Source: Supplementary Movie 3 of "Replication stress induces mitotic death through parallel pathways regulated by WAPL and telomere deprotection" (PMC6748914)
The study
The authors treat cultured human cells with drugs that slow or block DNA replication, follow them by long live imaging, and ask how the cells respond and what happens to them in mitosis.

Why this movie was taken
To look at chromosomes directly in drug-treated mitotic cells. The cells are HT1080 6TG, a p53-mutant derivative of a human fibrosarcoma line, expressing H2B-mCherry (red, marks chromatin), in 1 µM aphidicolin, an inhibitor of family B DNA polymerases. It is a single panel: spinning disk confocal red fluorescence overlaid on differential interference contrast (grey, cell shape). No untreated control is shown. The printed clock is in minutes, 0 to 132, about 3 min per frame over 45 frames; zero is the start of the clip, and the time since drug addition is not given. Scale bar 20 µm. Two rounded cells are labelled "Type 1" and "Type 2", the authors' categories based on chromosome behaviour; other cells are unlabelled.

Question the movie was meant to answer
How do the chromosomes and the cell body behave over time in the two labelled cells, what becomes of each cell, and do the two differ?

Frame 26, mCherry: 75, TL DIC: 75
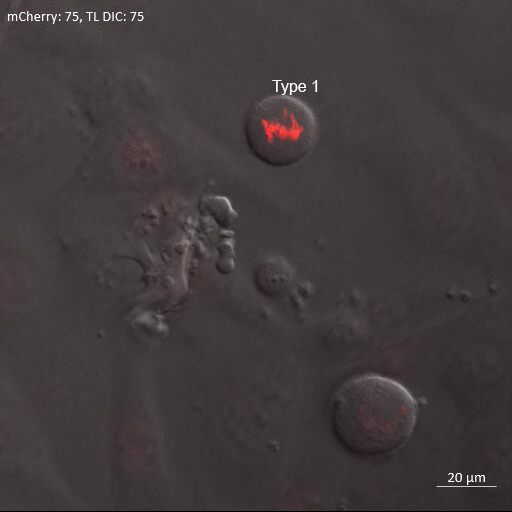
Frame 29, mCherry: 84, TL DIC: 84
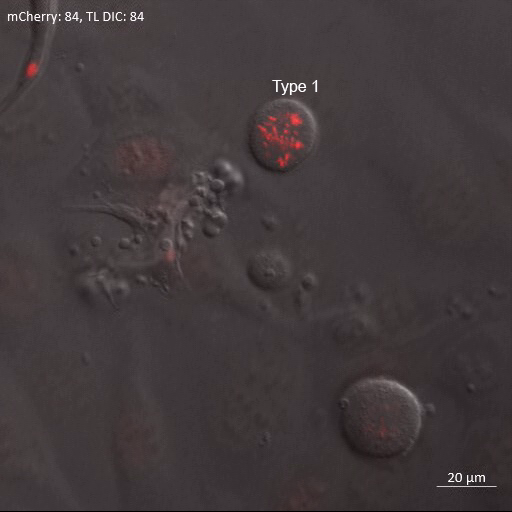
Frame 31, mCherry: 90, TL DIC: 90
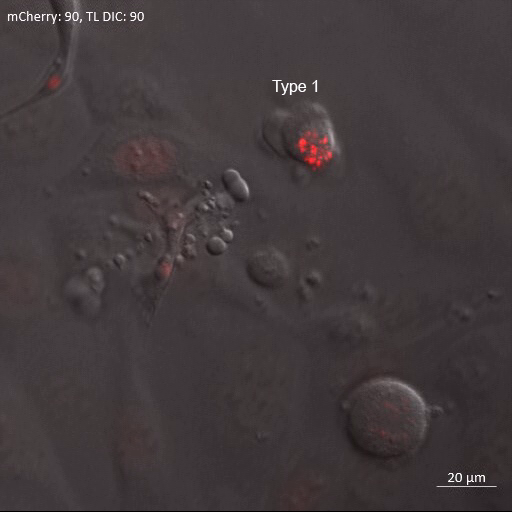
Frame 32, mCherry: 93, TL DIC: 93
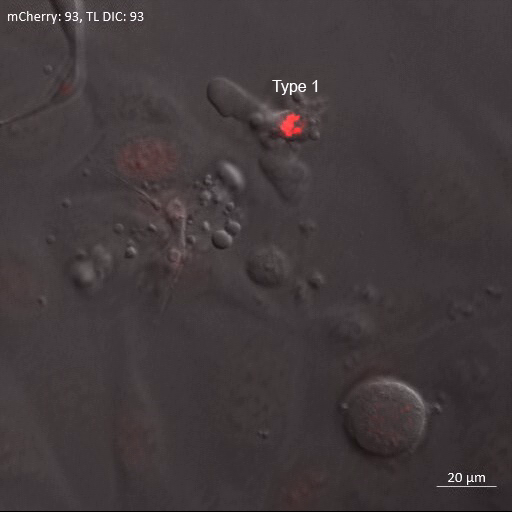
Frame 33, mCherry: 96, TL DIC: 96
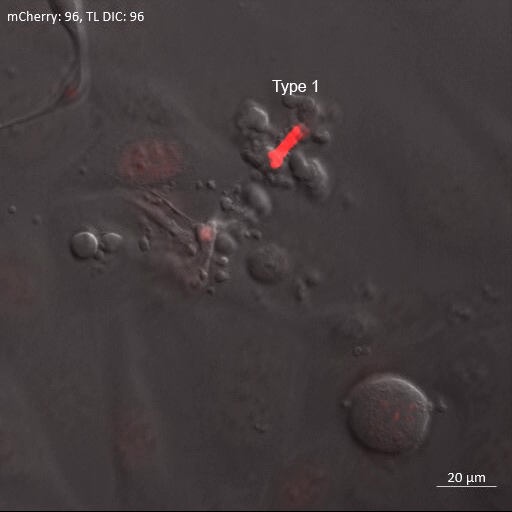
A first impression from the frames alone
Chromosomes scatter abruptly from a long-held band before any sign of death. Seen: the cell holds a pronged band to 75 min. Prongs lengthen at 78. At 81 clusters lie on both sides of a remaining central band, and by 84-87 no band is left. The margin stays smooth and round until the first large lobe at 90. The band survives at least 75 min and is lost in about 9. Known: in other human cells, sisters held too long in metaphase can part piecemeal under spindle pulling (cohesion fatigue). Inference: clusters on both sides with a leftover plate fit cohesion fatigue better than anaphase, since no two coherent masses or furrow form. Sub-lethal caspase activity cutting cohesin, or breakage of under-replicated chromosomes, could also do it. The suddenness suggests a threshold or trigger.

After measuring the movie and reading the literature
Chromosomes scatter minutes before an arrested cell dies
In one drug-treated cell stuck in mitosis, the lined-up chromosomes fall apart within about nine minutes and the cell changes shape about six minutes after they begin to; this is the event the authors themselves named "Type 1" death and attributed to lost cohesion between sister chromatids.

The limits come first. Among three cells that die in this clip, scatter before shape change is measured in one, absent in one and unscorable in one. Nothing in the movie marks kinetochores, securin or caspases, so the mechanism is inferred.

The event itself is real. In the Type 1 cell the chromatin is one compact band through 75 minutes. It opens over the next three frames: its width more than doubles, one piece becomes eight, and the largest piece falls to about a third of the area by 84 min, while total red signal holds. Clusters lie on both sides of a remaining plate at 81 min, without two coherent masses or a furrow.

The cell edge needs a correction. It is smooth but not round until 90 min. Fitted in every frame, its axis ratio stays between 1.00 and 1.08 through 81 min and first leaves that range at 84 (1.15), before lobes at 90. Scatter therefore leads shape change by about 6 min, give or take a frame.

The Type 2 cell differs: its plate buckles, blebs appear, and its chromatin clumps without scattering. The third cell is too dim to use. In Movie 4, which lacks the apoptosis effectors BAX and BAK, one cell loosens its chromosomes and exits with lobed nuclei. Measured, the loosening is modest until one frame just before exit, so this is weak evidence that spreading does not need apoptosis, and it does not repeat the abrupt event. Movies 1 and 2 cannot test it.

Cohesion fatigue is the best explanation, and it is the authors' own. They define Type 1 death by dispersion just before lethality, citing this movie, show the same sequence in Fig. 3d, and draw it in Fig. 8. Their spreads show sister separation that depends on spindle pulling, arrest and WAPL. WAPL depletion abolishes Type 1 death, while BAX BAK knockout reduces it and increases fully separated sisters. Yet they could not prove directly that dispersed bodies are single chromatids. The short interval also leaves room for hidden caspase activity in this cell.

The first reader's interpretation and its proposed WAPL and checkpoint-inhibition tests are thus already in print. Scattering was described after long metaphase in 2011 and after replication-perturbing drugs in 2017. What is left is one cell's timing, and the authors already raise sudden tension loss as a possible death signal. Novelty is low.

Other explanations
1. Apoptosis first (caspases cut cohesin or disrupt the spindle before visible blebbing), about 10%. For: only about 6 min separate scatter from shape change, so hidden caspase activity could precede both. Against: BAX BAK knockout raises severe cohesion loss. In Movie 4 one knockout cell loosens its chromosomes and exits alive, but measurement makes this weak: minor-axis SD rises only from about 10-12 to 12-15 px over 8.0-9.2 h, and full break-up (11 pieces, largest 0.44) appears in one frame at 9.3 h, just before exit. Caspase activity is not measured here.
2. Failed or premature anaphase, about 3%. For: clusters on both sides at 81 min. Against: plate remains, no two masses, no furrow. A PARP-inhibitor study found scattered cells with high cyclin B and securin, which is indirect.
3. Spindle collapse or loss of alignment of whole, still-paired chromosomes, about 3%; not excluded in this cell.
4. Breakage of under-replicated chromosomes, about 2%. Against: the authors report no shattered chromatin in any spread, control-like DNA content, no rescue by washout. They do report entangled chromosomes.
5. Optical artefact: rejected by steady total signal with more objects.

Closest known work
Nearest: PMC6748914 (opened), the source paper: same movie, same cell, same event, same explanation; lacks only the per-frame interval.
PMC3149067, 2011 (opened at search passages): chromosomes scatter after extended metaphase under five perturbations, reduced by suppressing microtubule dynamics or strengthening cohesion; differs in that scattered cells persist long-term in mitosis before dying or exiting, and no replication drug is used.
PMC5732777, 2017 (opened at search passages): replication-perturbing drugs cause metaphase arrest, chromatid scattering and death in H2B-mCherry HeLa cells; different drugs and line.
PMC3492190 (abstract only): cohesion fatigue under APC/C inhibition sustains checkpoint arrest.
Left as new: one cell's timing.

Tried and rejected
A texture-based outline failed. A first ellipse fit on selected frames suggested shape change might begin at 81 min; refitting every frame showed 1.064 at 81 lies within the earlier range, so that reading was dropped. One repeat of that fit returned no output. The third cell as a second example was dropped: signal too unstable. Movie 4 as showing over an hour of full scattering was dropped: only gradual loosening, with break-up in one frame. A second, lower Movie 4 cell showed a Y-shaped plate but no full scatter up to 7.5 h, the last frame viewed; a third above it was mostly out of focus before exit. Bleaching, focus and repeated frames were excluded for the Type 1 cell. A search for caspase cleavage of cohesin in arrest returned nothing relevant, which is not proof of absence.

